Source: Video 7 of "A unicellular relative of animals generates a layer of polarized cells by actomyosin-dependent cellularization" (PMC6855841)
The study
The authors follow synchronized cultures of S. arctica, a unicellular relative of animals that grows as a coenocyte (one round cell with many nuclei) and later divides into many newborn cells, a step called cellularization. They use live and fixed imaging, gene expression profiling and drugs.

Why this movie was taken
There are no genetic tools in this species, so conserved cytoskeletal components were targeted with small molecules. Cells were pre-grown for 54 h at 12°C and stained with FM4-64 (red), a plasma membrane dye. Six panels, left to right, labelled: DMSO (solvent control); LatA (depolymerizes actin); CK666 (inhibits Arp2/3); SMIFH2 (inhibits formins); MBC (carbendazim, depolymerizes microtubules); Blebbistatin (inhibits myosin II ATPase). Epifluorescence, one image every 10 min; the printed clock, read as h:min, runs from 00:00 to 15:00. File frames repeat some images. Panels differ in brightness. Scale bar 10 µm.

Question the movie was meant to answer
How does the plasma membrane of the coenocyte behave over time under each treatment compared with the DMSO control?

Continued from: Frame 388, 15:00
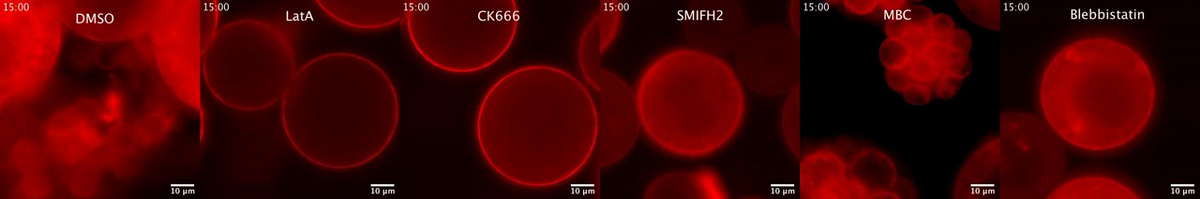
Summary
*S. arctica* coenocytes cellularize by growing plasma membrane inward from the surface around portions of shared cytoplasm, probably one nucleus each, although nuclei are not labelled. The control's surface turns mottled at 06:30, FM4-64-marked folds stand in by 06:40, and their fronts meet near the centre by about 07:10, roughly 0.6 µm/min. By 07:20 the folds have become rounded compartments, matching the "flip" that follows furrow convergence in this species (PMC13710129). The cells then wait inside the round outline until 09:40, when it breaks up and they are released, loosening and spreading by 12:20. Two large DMSO neighbours begin furrowing at 09:40–09:50; a third stays smooth. Actomyosin probably shapes the ingrowing membrane while vesicles supply it.

The MBC coenocytes furrow from 11:40 and about 12:00, reorganize into unequal compartments by about 13:00, and release at 14:00 and 14:40. LatA and CK666 coenocytes keep smooth, undivided surfaces to 15:00. SMIFH2 gains peripheral patches from about 04:00 that fade by about 08:00, and blebbistatin gains three isolated membrane-side spots from about 11:00; neither forms partitions.

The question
The movie answers partly. Control membrane invaginates and converges (06:30–07:10), reorganizes into enclosed compartments (07:20), holds, and is released as separate cells (09:40). With MBC, the same sequence occurs, about five hours after the central control but only two after its side neighbours, so this panel alone cannot prove a delay. Ingrowth is uneven and takes about 80 rather than 40–50 min to reach rounded compartments; other work finds the same slowing, with irregular furrow spacing (PMC13710129). With LatA, CK666, SMIFH2 or blebbistatin, no partition appears by 15:00, eight hours after the first control ingrowth. Actin filaments, Arp2/3 and myosin II thus appear necessary for ingrowth within this period, whereas normal microtubules mainly order it. The formin result is weaker: in the study's bright-field movie some SMIFH2 coenocytes do release cells, one as late as 22–23 h, and SMIFH2 also inhibits myosins (PMC8121067). Few cells, possible incomplete drug action and a still-smooth DMSO neighbour mean delay cannot be separated from permanent block. Focus blur limits the early SMIFH2 and blebbistatin readings, and makes blebbistatin's apparent widening from 43 to 49 µm uncertain.

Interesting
1. Ingrowth and release are separate steps. In the control about 40 min of ingrowth is followed by about 2 h 20 min of waiting inside the round outline; the MBC cells wait roughly 1–1.5 h. Release might need wall weakening that runs on its own clock rather than on furrow completion. The timing is fairly sure, the cause is a guess. Labelling the wall during release, and adding wall-degrading enzymes or inhibitors after flip, would test it.

2. Touching coenocytes may share their timing. The two MBC neighbours, 35 and 52 µm across, start within about 20 min of each other, and two DMSO neighbours start within 10 min as the cell between them releases. A shared cue, contact or chance could explain this; a third DMSO neighbour does not follow. Confidence is low. Comparing onset times in touching and isolated coenocytes, with nuclei labelled, would test it.

3. Furrows may initiate without being able to advance. SMIFH2 patches appear all round the periphery and fade, and blebbistatin spots persist without lengthening. In the study's companion blebbistatin movie an early cortical membrane network disappears within about 20 min, whereas a coenocyte already further along completes and releases. Myosin II may be needed to hold or drive early furrows but less so later. Confidence is moderate for blebbistatin, low for SMIFH2. Phalloidin staining, timed drug addition and washout could test it.

